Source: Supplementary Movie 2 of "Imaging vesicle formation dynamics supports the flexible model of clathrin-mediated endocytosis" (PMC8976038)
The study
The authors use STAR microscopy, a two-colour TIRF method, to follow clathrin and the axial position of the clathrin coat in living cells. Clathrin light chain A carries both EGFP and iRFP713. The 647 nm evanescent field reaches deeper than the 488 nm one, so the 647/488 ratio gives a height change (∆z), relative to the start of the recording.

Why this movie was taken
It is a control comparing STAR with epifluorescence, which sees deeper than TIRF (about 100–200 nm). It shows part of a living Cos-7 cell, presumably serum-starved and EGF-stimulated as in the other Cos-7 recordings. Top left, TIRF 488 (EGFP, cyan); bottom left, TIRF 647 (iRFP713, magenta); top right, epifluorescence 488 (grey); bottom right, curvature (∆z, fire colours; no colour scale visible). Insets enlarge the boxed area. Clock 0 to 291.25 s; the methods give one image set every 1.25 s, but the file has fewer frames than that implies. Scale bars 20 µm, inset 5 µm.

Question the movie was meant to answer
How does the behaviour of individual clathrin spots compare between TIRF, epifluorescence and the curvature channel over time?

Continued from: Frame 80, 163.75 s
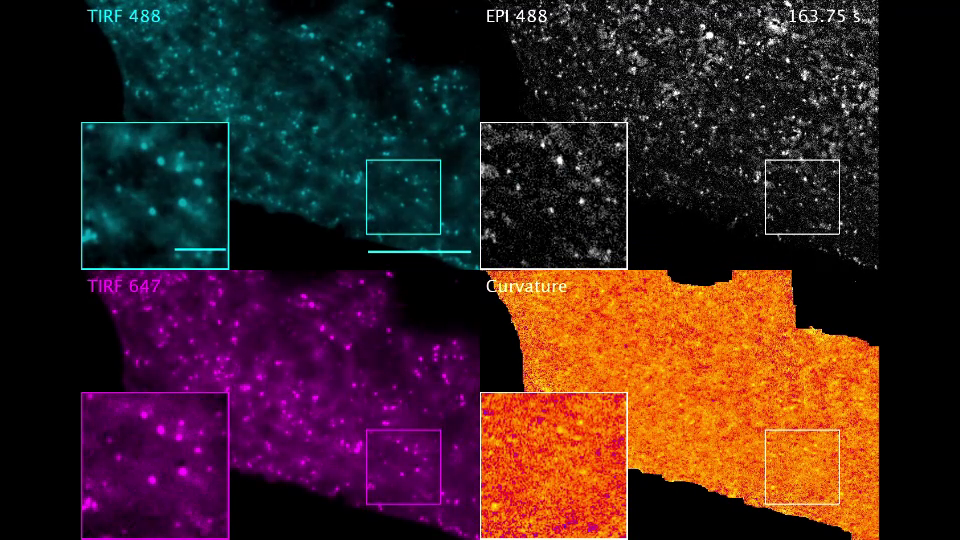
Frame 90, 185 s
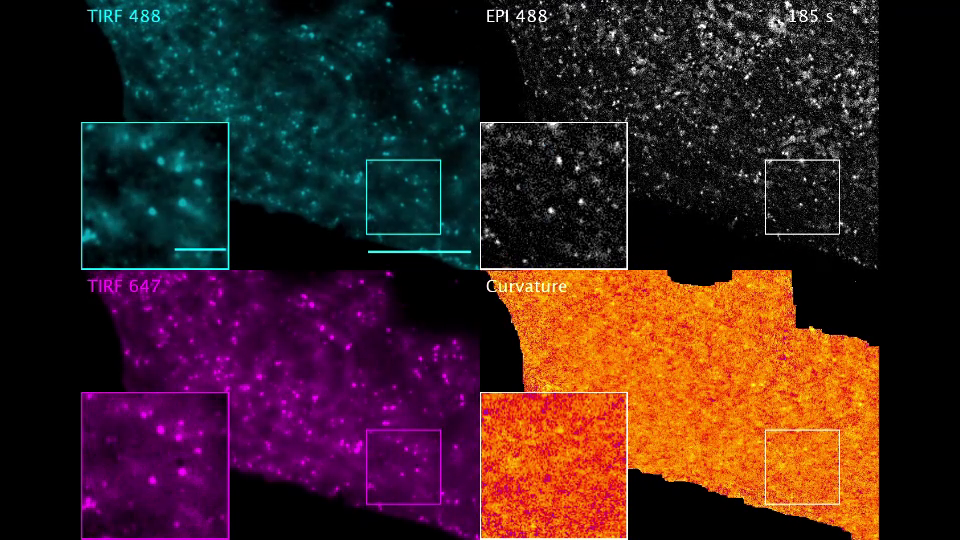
The underside of the cell lifts again, just below the first place. From about 170 s both TIRF channels darken there and a ∆z rise spreads to nearly 2 µm by 185 s. The small coat at its edge, rebuilt by about 140 s, fades once more in both TIRF channels and partly in epifluorescence, so local lifting and coat loss go together twice at this site. Lifting may carry the coat beyond the TIRF field, but the fading in epifluorescence suggests that clathrin is also shed.

Epifluorescence is an unsteady guide to the clathrin in single coats. The lower-left central coat almost vanishes at 172.5 to 175 s and is bright again at 176.25 s with TIRF unchanged. Other coats do not dim in the same images, so a general focus shift is not the reason; local noise or a structure passing above is likelier. The spot up and left of the upper pair also fades in epifluorescence but stays in TIRF.

The corner coat keeps losing TIRF signal, now with a weak ∆z rise, so inward movement is possible. The round structure near the top persists over its coat.

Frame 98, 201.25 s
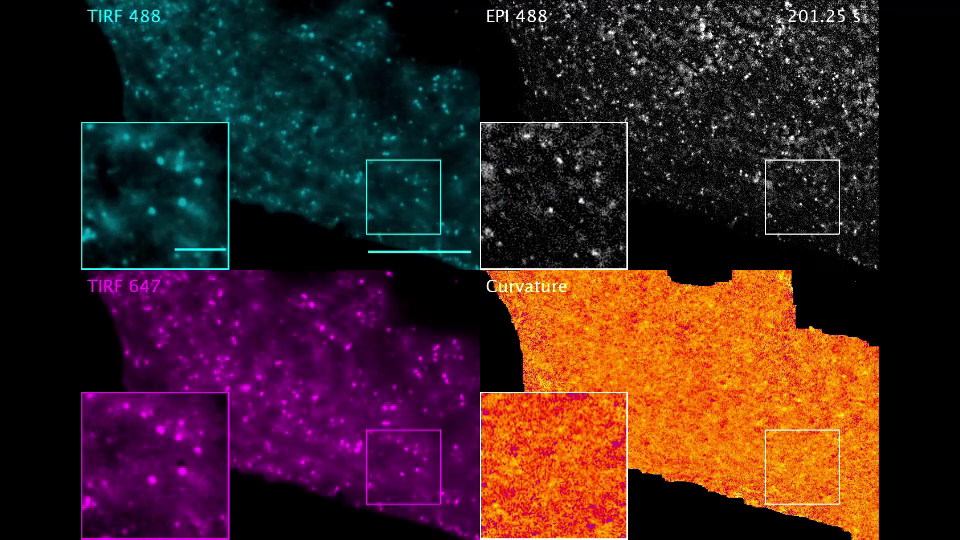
The second lifted patch persists at about 2 µm across through 201.25 s, still dark in TIRF and high in ∆z, while its small coat stays lost. Recurrence at nearly the same place points to a weakly attached region of the underside rather than a chance event.

The coat in the upper right corner has now gone from both TIRF channels by about 200 s, with epifluorescence also near background. It took over a minute to assemble and over a minute to decline, with a weak ∆z rise during the later decline, so internalisation of part of it is possible but not shown.

The coat below and to the right of the upper pair is bright in epifluorescence from 187.5 to 197.5 s and dims at 200 s. Its TIRF spots are present throughout and rise only slightly, so a structure above it or noise explains most of this change. The lower-left central coat dips again around 194 to 195 s while holding in TIRF.

Diffuse clathrin gathers deeper at the left edge of the enlarged area. The round structure near the top remains, still over its adherent coat.

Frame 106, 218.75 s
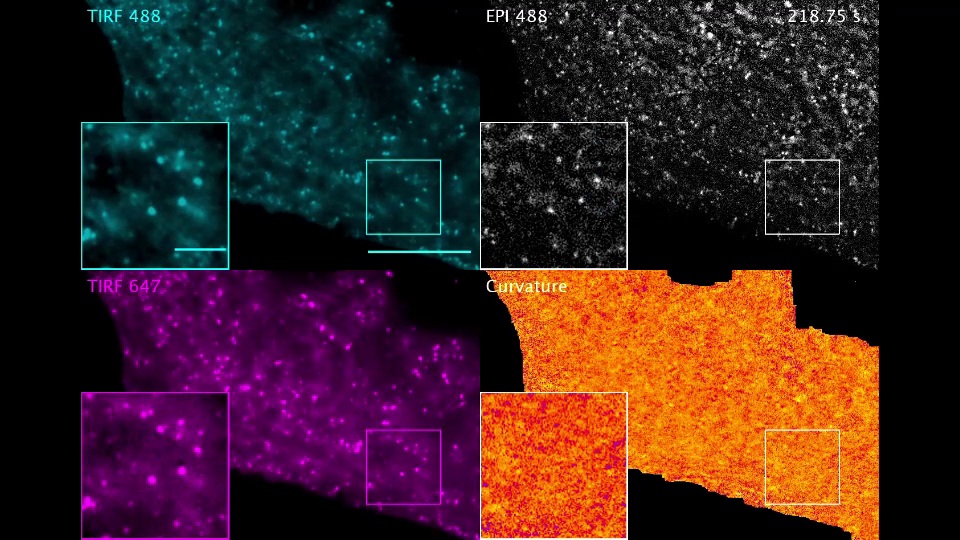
A coat in the upper right of the enlarged area begins to lose clathrin. The lower right-hand neighbour of the left coat, which had carried a ∆z rise for over a minute, fades from about 210 s in TIRF 647 and slightly later in TIRF 488, and its ∆z falls too. A pit moving deeper should lose the 488 signal first and keep a high ratio, so this looks more like clathrin leaving the site than sinking with it.

Beside the left coat, a new small spot has appeared in both TIRF channels, probably a young coat; epifluorescence does not yet show it. The left coat itself dims in epifluorescence after 212.5 s, and its ∆z rise weakens, while its TIRF signal holds.

The lifted patch widens to about 2.5 µm and shifts toward the left edge. Near the top of the cell, an elongated epifluorescence structure at about 207 s lies over an elongated adherent coat that barely changes in TIRF, so it is not simply deep clathrin. A ∆z rise over the round coat near the top is strongest around 207 s and remains. The central coats last to nearly 220 s.

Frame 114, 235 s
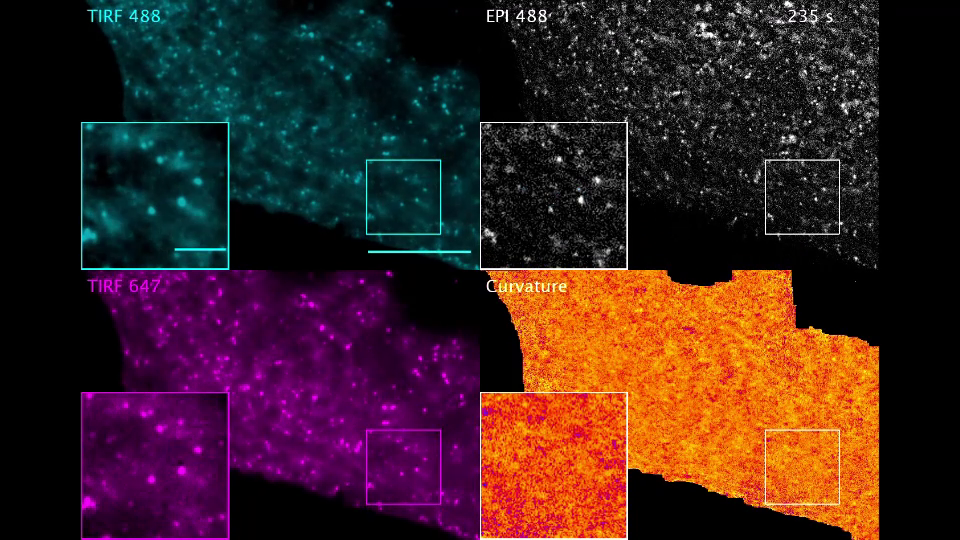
The lower right-hand neighbour of the left coat comes close to vanishing, the clearest loss of a long-lived coat in the enlarged area. Between about 219 and 235 s its spot falls by more than half in TIRF 488 and by almost three quarters in TIRF 647, and it drops to a trace in epifluorescence. Its earlier ∆z rise disappears as the clathrin goes. Disassembly, perhaps after prolonged curving, fits best; a vesicle that left and uncoated between images cannot be excluded. The small coat to its right fades over the same seconds.

The young coat beside the left one persists in both TIRF channels. The coat below and to the right stays bright in epifluorescence and TIRF, and the lower-left central coat dims only in epifluorescence.

The lifted patch reaches about 3 µm near 222 s, then shrinks, and TIRF signal begins to return there. In the upper cell, the short elongated structure seen in epifluorescence again lies over its elongated adherent coat; diffuse clathrin around it rearranges and is probably deeper.

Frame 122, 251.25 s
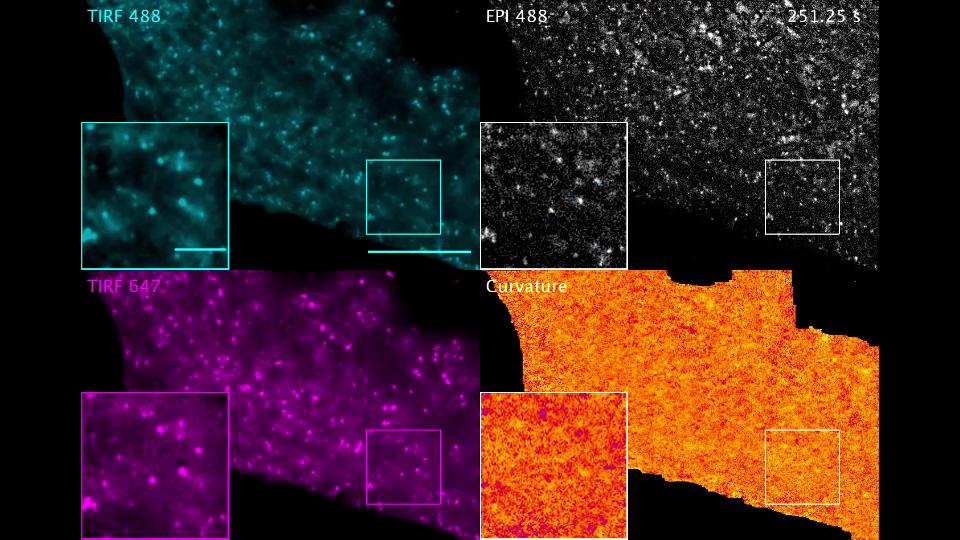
Clathrin returns to the site that was nearly emptied. The lower right-hand neighbour of the left coat is at its faintest at about 235 to 240 s, then regains part of its signal in both TIRF channels by 251.25 s, weakly in epifluorescence. A fresh coat may be assembling at the same place, or a remnant of the old one may be growing. Its ∆z stays below the starting level, as expected for clathrin close to the glass.

The coat below and to the right of the upper pair is not ending: its epifluorescence dips in single images, most at 247.5 s, but its TIRF spots hold throughout. The small coat nearer the upper pair's right side is still missing.

The left coat, the young coat beside it and the central coats remain. The upper-right central coat keeps its ∆z rise.

In the upper cell, a dark-end ∆z streak about 2 µm long has persisted since before 220 s, with no bright coat under it. The membrane there may lie closer to the glass than at the start, perhaps along an adhesion, though nothing here marks adhesions.

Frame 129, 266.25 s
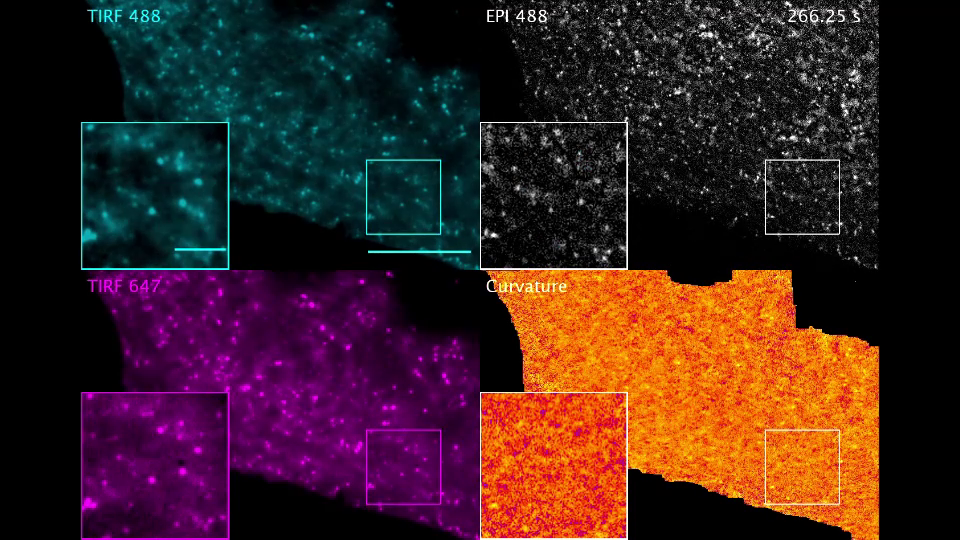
Small coats are assembling again while the large ones persist. The coat to the right of the upper pair starts to reappear in both TIRF channels by 266.25 s, at a site already emptied twice, and the corner site gains clathrin, most clearly in TIRF 647. The emptied lower right-hand neighbour of the left coat keeps only the partial signal it regained. Such repeated use suits hot spots better than independent nucleation, although two close sites could not be separated here.

The coat below and to the right of the upper pair stays bright in both TIRF channels, as do the central coats, now for about 266 s. The lower-left cluster and the upper-right central coat keep their point-like ∆z rises, so long-lived coats are not all flat.

Just above the enlarged area, the row of spots seen in epifluorescence matches adherent coats present in TIRF, so it is not a row of endosomes. In the upper cell, a granular cluster without TIRF partners shifts around, probably deeper clathrin. The dark-end ∆z streak remains.

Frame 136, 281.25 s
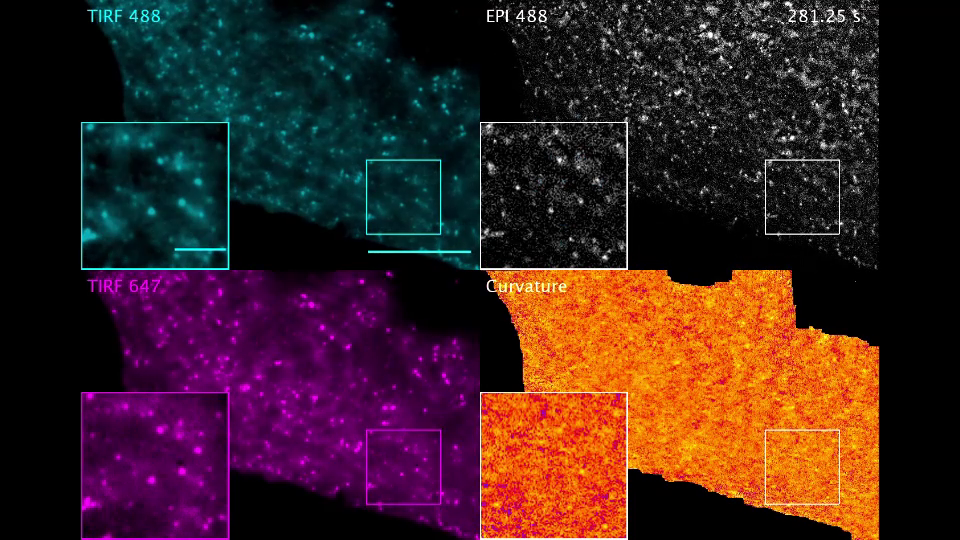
The young coat beside the left coat of the upper pair now shows in epifluorescence as well as in TIRF, from about 272 s. It has been on the membrane since about 207 s, so its late appearance in epifluorescence reflects a weak signal against deeper background, not a carrier arriving above. This accounts for part of why the upper pair stands out more at 281.25 s.

The small coats to the right of the upper pair and near the right edge strengthen in TIRF 647, each at a site that had been empty. Assembly and loss therefore continue around coats that do not move.

Deeper clathrin remains mobile: hazy arcs in the upper right broaden and shift between 268.75 and 275 s without TIRF changes, while the compact spots among them lie over adherent coats and stay put. The row just above the enlarged area belongs to that second group.

The ∆z rise at the lower-left cluster weakens slightly but is still present, and dark-end patches along the lower margin continue at their earlier level.

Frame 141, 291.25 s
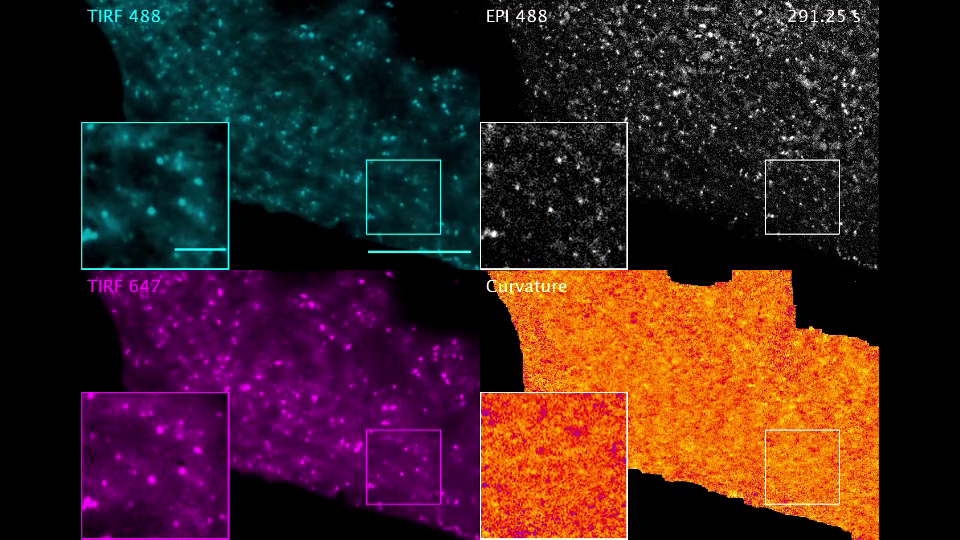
The recording ends with a stable set of bright coats and continuing turnover among dimmer ones. The left coat of the upper pair and the central coats are still in place after about 291 s, and the left and upper-right central coats still carry point-like ∆z rises. In other work, pits last about a minute and flat plaques for 2 to 16 min, including long-lived structures under COS cells (PMC2731173), so plaques, perhaps curving in part or with pits at their edges, are a likely identity.

The lower-left cluster brightens strongly in epifluorescence by 285 s, with a smaller gain in both TIRF channels, so clathrin is probably being added at the coat itself. The young coat beside the left one also strengthens. The lower-right coats remain in TIRF 647 and epifluorescence.

In the upper cell, the bright clump that holds its place lies over an elongated adherent coat. Epifluorescence therefore mixes adherent coats with mobile deeper clathrin, and only comparison with TIRF separates them. No coat is shown completing internalisation.

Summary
Clathrin polymerises into coats around cargo at the plasma membrane; in other work these coats bend into pits that dynamin cuts free and auxilin and Hsc70 uncoat. Here the adherent membrane carries two populations. Bright coats, about 60% of the TIRF 647 spots present at 0 s, stay at their sites to 291.25 s. Dimmer coats turn over around them: those seen to appear and disappear last a median of about 54 s, close to pit lifetimes elsewhere (about 62 s, PMC2731173). Some sites are refilled after emptying. One long-lived coat, the lower right-hand neighbour of the upper pair's left coat, nearly vanishes between about 210 and 235 s and partly returns by 251 s.

Several lasting coats carry sustained point-like ∆z rises, notably the left coat of the upper pair, the upper-right central coat and the lower-left cluster. A patch of the underside probably lifts twice (about 8–70 s and 170–235 s). Deeper clathrin, probably endosomal or trans-Golgi, rearranges within seconds. No coat is shown completing internalisation.

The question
The movie answers this partly. TIRF gives the steadiest record of single coats, although the brightest are at the display ceiling, so changes in their clathrin content are hidden. Epifluorescence shows most of the same lasting coats, but adds mobile curved clusters and fluctuates: the lower-left central coat nearly vanishes at 172.5–175 s and returns at 176.25 s with TIRF unchanged. Other coats do not dim together, so a general focus shift is not the cause. When small coats are lost, TIRF and epifluorescence usually fade together, as at the lower right between 26 and 35 s, which fits loss of clathrin better than clathrin merely moving out of the TIRF field. The curvature channel is noisy in single images, but averaged over several seconds it distinguishes coats: similarly bright neighbours rise or do not. Most losses are not preceded by a new ∆z rise. Without a colour scale, tracks or a scission marker, the movie cannot show the order of bending and internalisation.

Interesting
First, some coats hold a ∆z rise for minutes without leaving. They could be stalled curved pits, plaques with pits at their edges, or coats with a carrier docked above. In STAR studies, positive ∆z in newly formed coats is read as vesicle formation and no change as a flat lattice (PMC10802377); these older, lasting coats fit neither class neatly. The rises are fairly certain, their cause is not. Platinum-replica electron microscopy of the same coats, with dynamin and AP2 imaging, would decide.

Second, a TIRF-dim patch up to about 3.6 µm wide shows a ∆z rise twice at nearly the same place, and a small coat at its edge disappears both times and rebuilds after the first episode. The membrane may lift between adhesions and disturb the coat. My confidence is moderate, since an organelle displacing diffuse clathrin could look similar. A membrane marker in two-wavelength TIRF, with interference reflection and paxillin imaging, would test it.

Third, emptied sites are refilled, for example to the right of the upper pair and low in the enlarged area. In other work such hot spots occur on adherent surfaces, including those of COS cells (PMC2731173). Lasting adaptors or cytoskeletal anchors could mark the place. Refilling is fairly certain within the optical resolution. AP2 and FCHo imaging during the empty interval would show whether a scaffold stays behind.

